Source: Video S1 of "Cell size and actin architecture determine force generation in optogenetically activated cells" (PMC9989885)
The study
The authors use blue light to activate RhoA, a regulator of actomyosin contraction, in single NIH 3T3 fibroblasts carrying the CRY2/CIBN optogenetic system (CIBN-GFP-CAAX and optoGEF-RhoA). Cells sit on adhesive micropatterns on soft polyacrylamide gel (4.47 kPa), and the forces they apply to the gel are measured.

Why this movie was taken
It shows a disc-shaped fibronectin micropattern during an experiment with one 100 ms whole-cell light pulse. The pattern is printed with fibronectin plus Alexa546-fibrinogen, so the signal is probably the protein on the gel, not the cell. Colours appear to be a false-colour intensity scale (not explained). Disc size (500, 1000 or 1500 µm² in the study) and pulse time are not stated for this movie. Single panel; printed clock 00:00:00 to 00:24:45 (read as h:min:s), about 15 s per frame. Scale bar 10 µm.

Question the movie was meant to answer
Does the fibronectin pattern under the cell change shape or position over the recording, and if so when and where?

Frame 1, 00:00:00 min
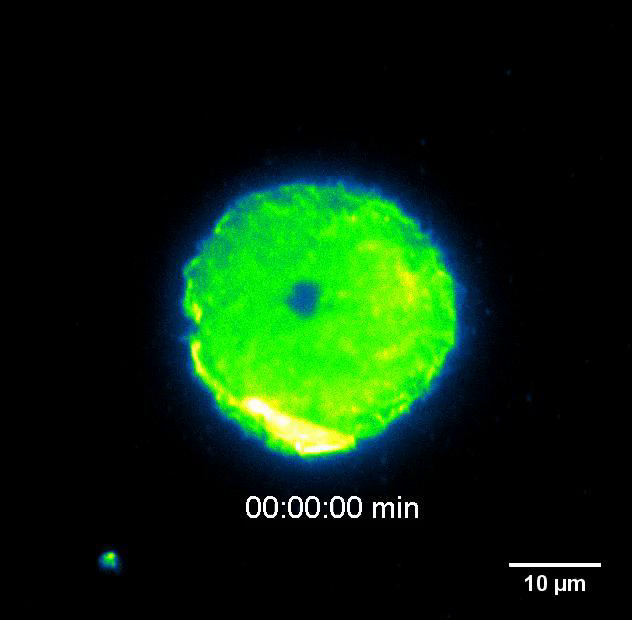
The system is a single fibroblast coupled to a soft gel through a printed island of fibronectin. Integrins in the cell's focal adhesions grip the fibronectin, and inside the cell myosin II pulls on actin bundles anchored at those adhesions. RhoA sets that pull: it activates ROCK, which raises myosin light-chain phosphorylation, and formins, which build actin. Blue light brings CRY2-linked optoGEF-RhoA to CIBN at the plasma membrane, where it switches on RhoA. The experiment asks whether the resulting extra contraction drags or distorts the matrix, or is borne elastically by the gel with the island intact.

The cell itself is unseen here; the signal is probably labelled fibrinogen printed with the fibronectin. The protein forms a nearly round island about 30 µm across, roughly 700 µm², between the study's 500 and 1000 µm² sizes. Its coat is continuous but uneven, with a protein-poor spot near the middle, a notch in one flank and a dense, angular deposit at one margin, perhaps folded or piled-up protein. The rim is ragged with short streaks, which could be printing defects or matrix already tugged by adhesions under resting tension. One frame cannot separate these, but the marks give fixed landmarks for detecting later displacement.

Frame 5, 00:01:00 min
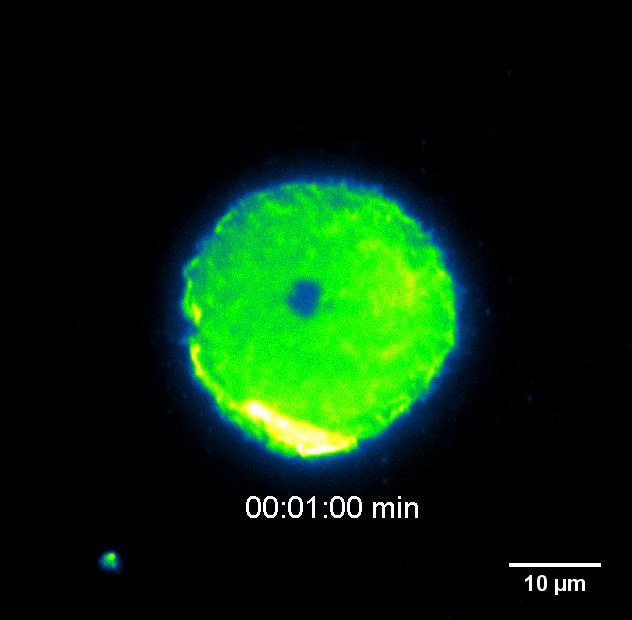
The matrix island nearly holds its shape and place through this first minute, so the unseen cell, if it is pulling, changes its load only slightly. The inner corner of the dense deposit and the margin facing it each sit about 0.2 to 0.3 µm further out, while the rest of the rim, the protein-poor spot and the flank notch keep their relative places to within about 0.15 µm. That could be a slight easing of resting tension, but it is close to the measurement limit. A nearly steady island does not mean a relaxed cell: focal adhesions under constant myosin tension would hold the gel at a fixed strain, with the elastic gel balancing the pull. The ragged rim streaks persist too, which argues against rapid tugging or remodelling there but fits either printing defects or a standing load.

The protein signal dims slightly across the island, most likely from bleaching or a small focus change rather than protein loss. Because the pulse time is unknown, this interval cannot yet be read as either a resting baseline or a lack of response to RhoA.

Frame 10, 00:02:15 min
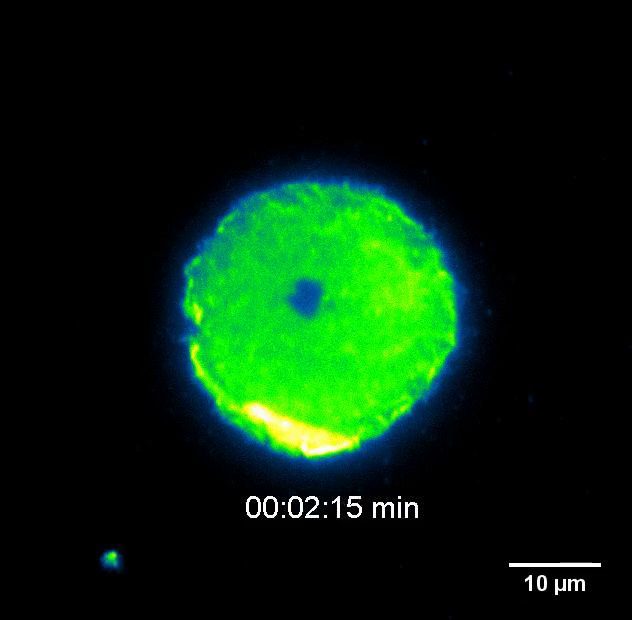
The matrix island still keeps its shape, so nothing here shows the unseen cell changing its pull on the gel. A rise in RhoA-driven contraction should draw opposite margins inward and leave the centre nearly still, because adhesions near the rim usually carry most of the load. Instead, the diameter is unchanged within measurement error, and the protein-poor spot and most landmarks shift together by only about 0.1 to 0.2 µm. Specks well outside the island move similarly, which points to stage or gel drift rather than traction.

The protein signal keeps fading, most clearly on the brighter flank opposite the notch. With no gap opening or protein gathering elsewhere, gradual bleaching remains more likely than cells stripping or remodelling the matrix.

In other work, CRY2 recruitment takes seconds and traction rises within a minute or two. The pulse may therefore not have come yet, or the added strain may be too small to see by eye.

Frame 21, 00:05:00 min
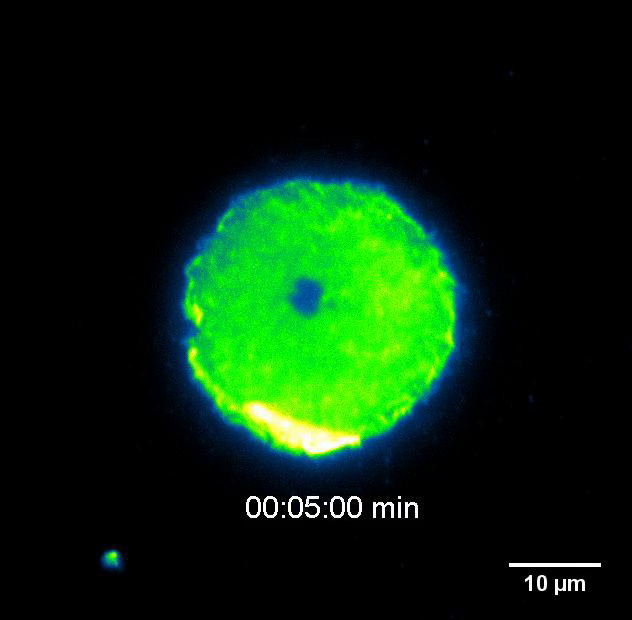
The matrix island still bears the unseen cell's load without visible distortion, so five minutes in there is no sign of a contraction strong enough to deform the whole pattern. The protein-poor spot and the flank notch keep their places. The margin at the dense deposit may sit about 0.2 µm further inward, but that is close to the earlier drift, and opposite margins do not close in together as they would if actomyosin tension rose around the rim.

The protein signal now rises, clearest in the last minute, over the flank opposite the notch and around the deposit. Squeezing the matrix enough to concentrate the label should also shrink the island noticeably, and any fibronectin the fibroblast secretes would be unlabelled. A small focus or illumination change is therefore more likely. This recovery also weakens my earlier bleaching explanation: bleached dye would not come back, so at least part of that dimming was probably optical.

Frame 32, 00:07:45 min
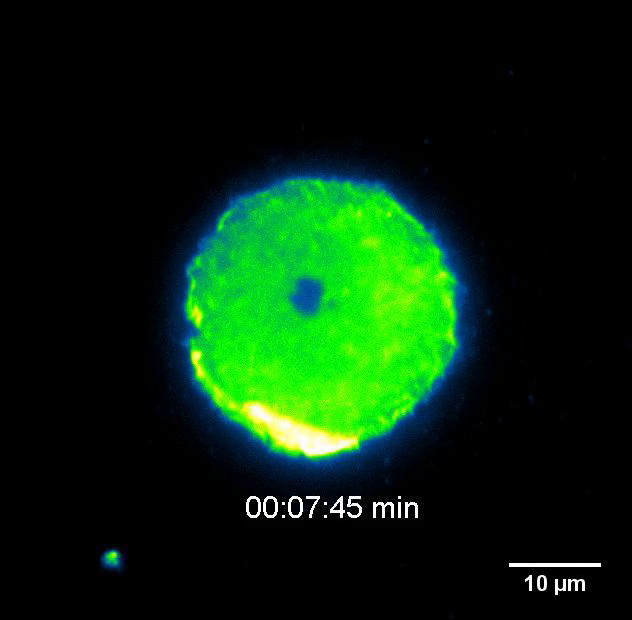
The fibroblast may now be slowly easing its pull along one axis. The dense deposit and the margin facing it each move outward by roughly 0.25 to 0.3 µm over the interval, so the island lengthens by about 0.5 µm between them. Gel drift is an unlikely cause, because the protein-poor spot and the specks outside the island barely move and the two margins part in opposite directions. The notched flank does not join in: the rim just below the notch shifts by about 0.4 µm, mostly sideways along the edge toward the deposit and only about 0.2 µm inward, and the opposite flank stays nearly still.

Lower myosin tension in actin bundles running between the deposit and the facing margin would let the stretched gel carry both ends outward. The sideways shift beside the notch suggests that adhesions there are redistributing load, or that a loosely bound protein edge is being tugged. The slow, uneven change fits ordinary remodelling of adhesions and stress fibres, and its direction is opposite to what a whole-cell RhoA pulse should cause.

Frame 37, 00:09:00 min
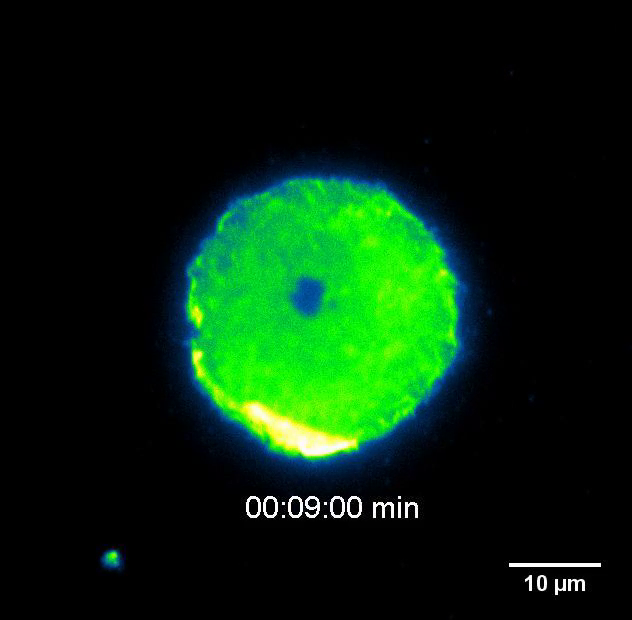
The fibroblast appears to hold a nearly steady pull over this interval, with at most a slight further easing away from the notch. The rim below the notch stays where its earlier shift left it, with no further inward movement or recoil beyond about 0.1 µm, and the deposit and the margin facing it move by less than 0.1 µm. The opposite flank and the rim on either side of it sit about 0.1 to 0.2 µm further out, while outside specks and the protein-poor spot hardly drift. Each shift is near the measurement limit, but all point outward, as expected if resting tension were falling slowly. Nothing here looks like a RhoA pulse, which should draw margins inward within a minute or two.

The label dims again over that flank while the island keeps nearly the same size, consistent with a focus or illumination change, perhaps with some bleaching, rather than matrix being thinned or removed.

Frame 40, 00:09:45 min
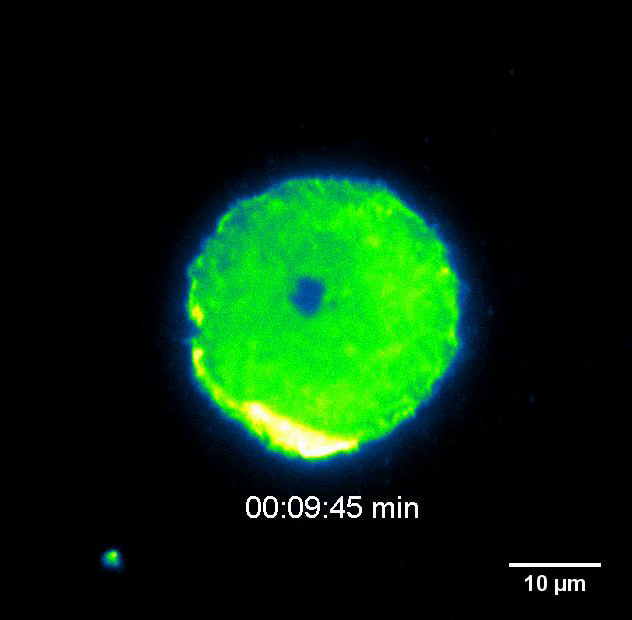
The fibroblast lets one part of the rim ease outward over these 45 seconds, while the rest of the matrix island stays in balance with its pull. The shoulder between the margin facing the deposit and the flank opposite the notch moves out by about 0.2 to 0.3 µm. The protein-poor spot, the outside specks and most other margins stay within about 0.1 to 0.15 µm, and the rim below the notch neither creeps further nor springs back. So local a shift suggests adhesions or an actin bundle at that shoulder losing some tension.

This does not exclude a modest RhoA response elsewhere. If resting traction already displaces the rim by around a micrometre, a plausible guess for a fibroblast on gel this soft, a 10% rise in pull would add only about 0.1 µm, lost in the drift. There is, however, no inward movement to suggest one.

The label brightens slightly across much of the island without shrinkage, so its earlier dimming again looks largely optical rather than a loss of matrix.

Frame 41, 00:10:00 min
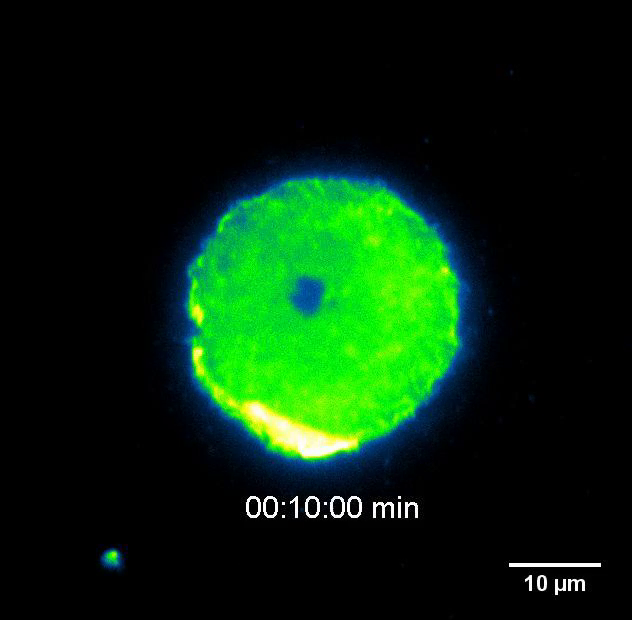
The matrix island shows no measurable movement in these 15 seconds, so nothing indicates that the unseen fibroblast has changed its pull on the gel. The margins, the protein-poor spot and the dense deposit hold their places to within about 0.1 µm, and the shoulder that had just eased outward stays where it was.

The interval is short compared with the contractile response. In other work, CRY2 recruitment takes less than 10 seconds and traction climbs toward a plateau over about a minute [PMC5309899]. A pulse delivered just now could therefore have switched on RhoA without yet straining the matrix.

The label is essentially steady, no more than about 1% brighter, so there is no sign of cells removing or compacting fibronectin.

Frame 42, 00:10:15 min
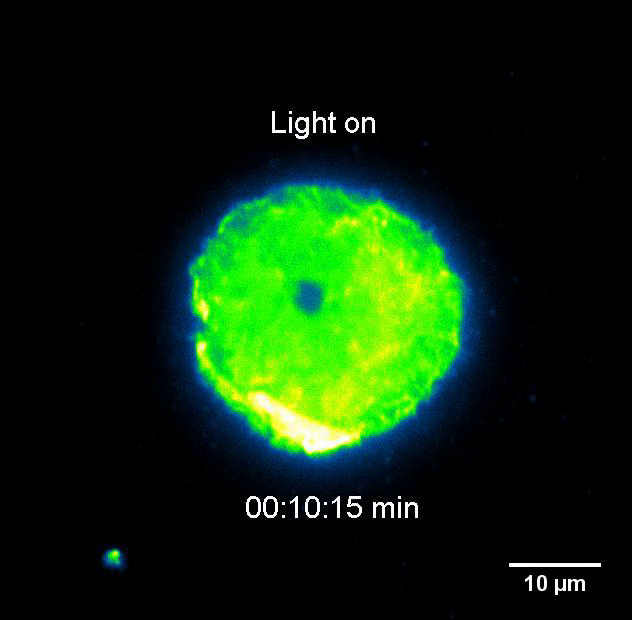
The fibroblast contracts and deforms the matrix island, in the first frame marked "Light on". The margin facing the dense deposit moves inward by about 0.9 µm, and its shoulder toward the flank opposite the notch by nearly 1.4 µm, flattening the rim there. The deposit moves in by about 0.5 µm at its outer edge and nearly 0.9 µm at its inner corner, and the notched flank by about 0.5 µm. The opposite flank barely moves, its apparent shift outward being mostly shared drift and brightening. The island shortens by roughly 5% along the deposit axis and 7% along the oblique axis from the deposit's inner corner to the flattened shoulder. Outside specks shift only 0.1 to 0.2 µm and stay as sharp as before, so neither drift nor a focus jump explains rim movements of this size.

Most likely, newly activated RhoA raises myosin pull, loading the gel along the strongest actin bundles. The response falls within 15 seconds, which is fast, but in this study's force recording of another cell the main force axis also jumps from one 15-second frame to the next. The label brightens by about 30%, and outside specks brighten too, so that gain is mainly optical. The protein-poor spot shrinks by nearly a fifth, which fits compaction of the matrix around it.

Earlier frames now read as resting baseline, making the slow outward creep spontaneous rather than RhoA-triggered.

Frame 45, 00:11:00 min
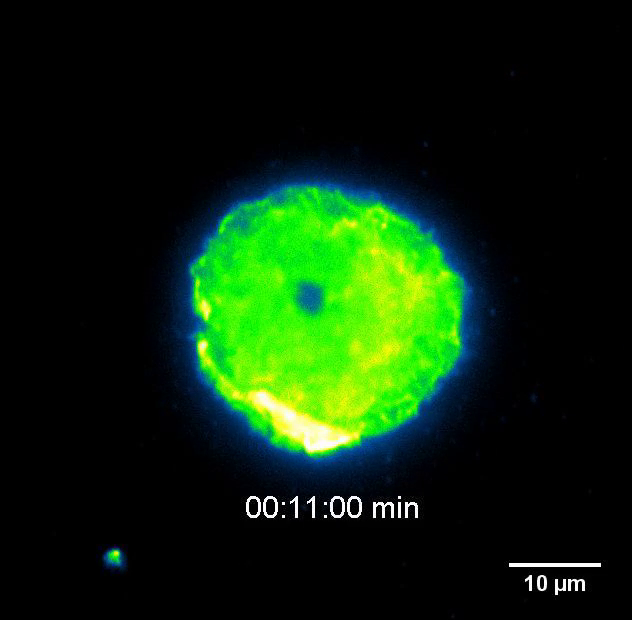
The fibroblast goes on tightening after the first abrupt step, as the "Light on" label disappears. The shoulder between the margin facing the deposit and the flank opposite the notch creeps in by another 0.3 µm, that margin by 0.1 to 0.3 µm and the deposit's inner corner by about 0.1 µm. Outside specks shift together by only about 0.1 µm, and the protein-poor spot narrows very slightly. The label stays up for at least 30 seconds, so it marks the event rather than the 100 ms pulse itself.

A fast step followed by slower creep in the same direction is what RhoA, ROCK and myosin acting in sequence should give: in other work, traction under this optoGEF climbs toward a plateau over about a minute [PMC5309899]. A focus jump at photoactivation would not keep pulling the same part of the rim inward. Contraction remains strongest along the oblique axis that shortened first, probably because the main actin bundles run that way. The coat stays continuous, so the gel appears to carry the added force with its fibronectin still attached.

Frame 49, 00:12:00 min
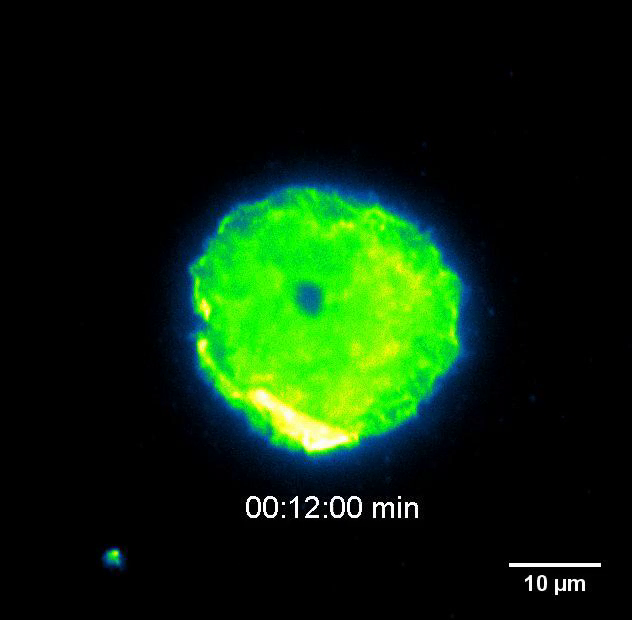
The fibroblast continues to tighten its grip on the matrix, about two minutes after the pulse, when RhoA, ROCK and myosin should be nearing their peak effect. After allowing for the roughly 0.1 µm shift of specks outside the island, the flank opposite the notch, the dense deposit, the notched flank and the margin facing the deposit each sit about 0.1 to 0.2 µm further inward, while the protein-poor spot stays in place and shrinks a little more. Each change is small, but nearly all margins converge on a quiet centre, the pattern expected of whole-cell contraction, and the creep is slowing. The island is now about 6% shorter than at 10:00 along the deposit axis and about 10% shorter along the oblique axis, so the cell still pulls mainly in one direction.

The label also dims over the flank opposite the notch, which could make the blurred rim look smaller, although rim streaks there move slightly inward too. No gap or tear opens, so the coat stays attached, with the added force probably borne by the gel.

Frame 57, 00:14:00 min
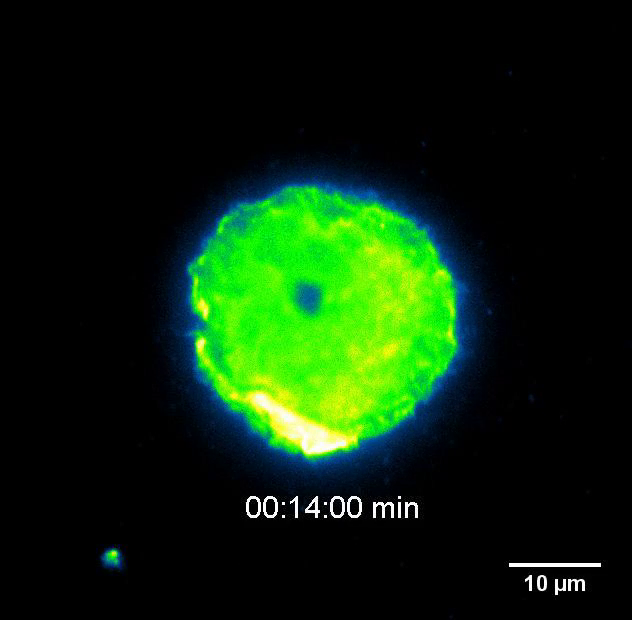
The fibroblast reaches its strongest contraction early in this interval, about 12:15 to 12:45, and then begins to ease the strain it put on the matrix. From then to 14:00 the dense deposit moves outward by about 0.4 µm, its inner corner by about 0.2 µm, and the margin facing it by 0.2 to 0.3 µm, most at its flattened shoulder. The notched and opposite flanks move only with the 0.2 µm shift shared by outside specks. The island lengthens by about 0.5 µm along the deposit axis, so it is partly undoing its earlier distortion, and the protein-poor spot starts to widen after reaching its smallest size.

The peak comes just over two minutes after the pulse, a plausible time for RhoA, ROCK and myosin activity to crest. In other work, the recruited GEF leaves the membrane over about five minutes [PMC5309899]; RhoA activity and myosin phosphorylation then fall, and the elastic gel pulls adhesions back. Opposite margins separating while outside specks drift together fits that better than refocusing. The coat stays continuous, suggesting elastic strain rather than torn matrix.

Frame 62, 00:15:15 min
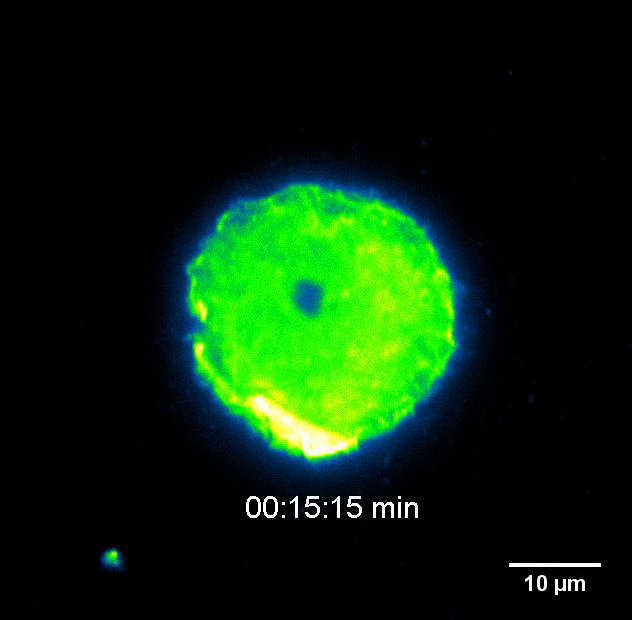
The fibroblast probably continues to relax, letting the gel carry the matrix back toward its resting shape about five minutes after the pulse. The margin facing the dense deposit moves outward by about 0.25 to 0.4 µm, most at its flattened shoulder, while the deposit's outer edge moves out by about 0.2 µm and its inner corner by about 0.3 µm. The island therefore lengthens by roughly 0.5 µm along the deposit axis and 0.7 µm along the oblique one that had shortened most. The notched flank now moves out too, by about 0.2 µm, and the rim below the notch slides toward the deposit, while the protein-poor spot widens and outside specks stay within about 0.1 µm.

Opposite margins separating around a quiet centre strengthens the recovery reading: as RhoA activity and myosin pull decline, stored elastic strain should return the adhesions outward. Only the flank opposite the notch fails to recover and sits about 0.1 µm further in, so release is uneven, perhaps following the bundles that carried most load. Gradual refocusing would not readily explain the rim's sideways slide. The coat remains continuous.

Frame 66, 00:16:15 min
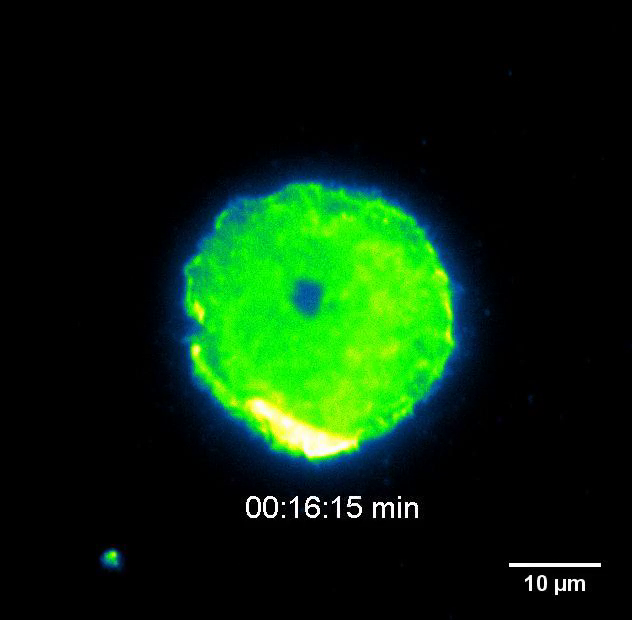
The fibroblast probably goes on easing its pull about six minutes after the pulse, with release continuing at adhesions on the notched flank and at the margin facing the deposit. The rims on both sides of the notch creep outward by about 0.3 µm over the minute, and the facing margin by 0.2 to 0.3 µm, while outside specks and the protein-poor spot hardly move. The flank opposite the notch does the reverse, edging inward by about 0.1 µm. The notched flank has now undone most of its earlier inward movement.

The deposit's inner corner also shifts outward by about 0.2 µm, while its outer edge, which recovered earlier, stays still. Margins recovering at different times suggests that adhesions and actin bundles lose tension at different rates as RhoA activity declines. Spontaneous adhesion remodelling could still contribute. The coat remains continuous, consistent with elastic recoil of the gel carrying attached fibronectin.

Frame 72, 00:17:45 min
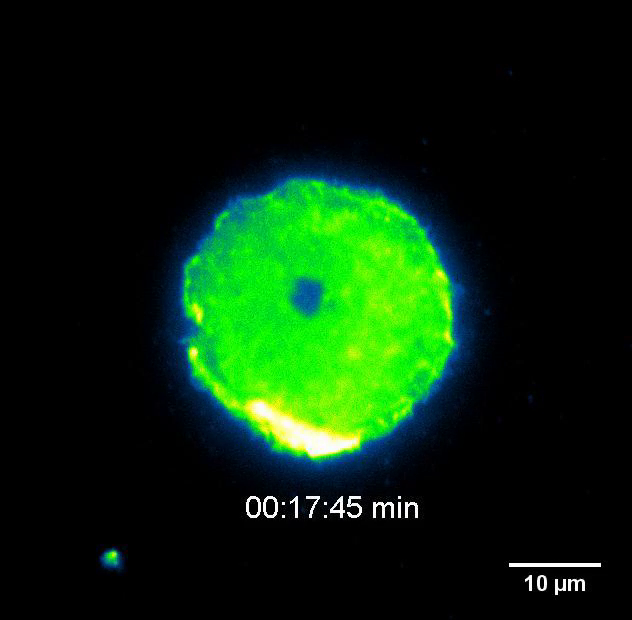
The fibroblast probably lets go of more of its load at the margin facing the dense deposit, about seven minutes after the pulse. This margin moves outward by about 0.3 to 0.4 µm, spread over the whole interval in small increments. The notched flank creeps outward by another 0.2 to 0.3 µm, while the opposite flank and outside specks stay within roughly 0.1 µm and the deposit's outer edge slips back inward by a little over 0.1 µm. Neither drift nor a general focus change explains so directional a movement. The middle of the facing margin has regained most of its inward step, but its flattened shoulder is still about 0.7 µm inside its position at 10:00.

The smooth pace fits myosin tension falling as RhoA activity fades, with the stretched gel drawing adhesions back. The lagging shoulder, where contraction was strongest, may be held by actin bundles that keep their tension longer. The coat stays continuous, so the fibronectin itself probably recoils with the gel rather than detaching.

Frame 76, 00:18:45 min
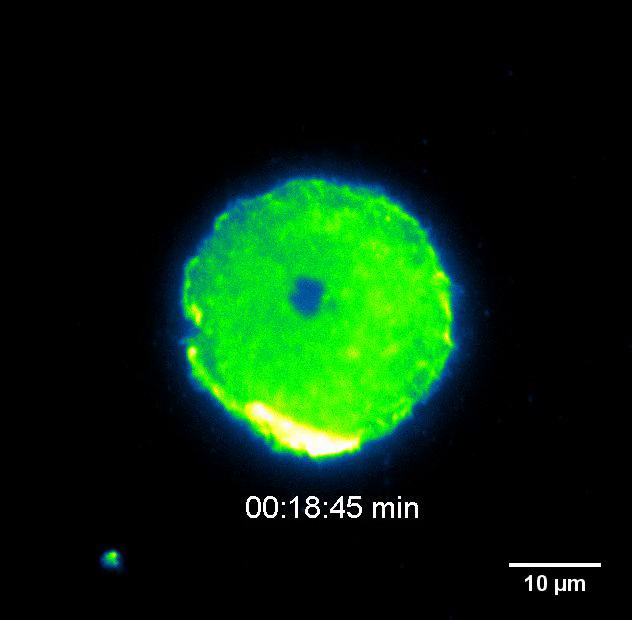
The fibroblast still seems to be easing its load, slowly, about eight and a half minutes after the pulse. The margin facing the dense deposit and its flattened shoulder move outward by a further 0.2 to 0.3 µm, while the protein-poor spot, the opposite flank and the outside specks move by no more than about 0.1 µm. The notched flank and the deposit's inner corner edge outward by less than 0.1 µm, so these parts of the rim are close to balance and the remaining recovery is concentrated where contraction was strongest.

The protein-poor spot is back to about its size before the pulse, so matrix near the cell centre seems to have recovered before that shoulder. Slower release there fits adhesions or actin bundles that keep tension longer than their neighbours as RhoA activity nears its resting level. The label dims across the island without any shrinkage, so matrix loss remains unlikely.

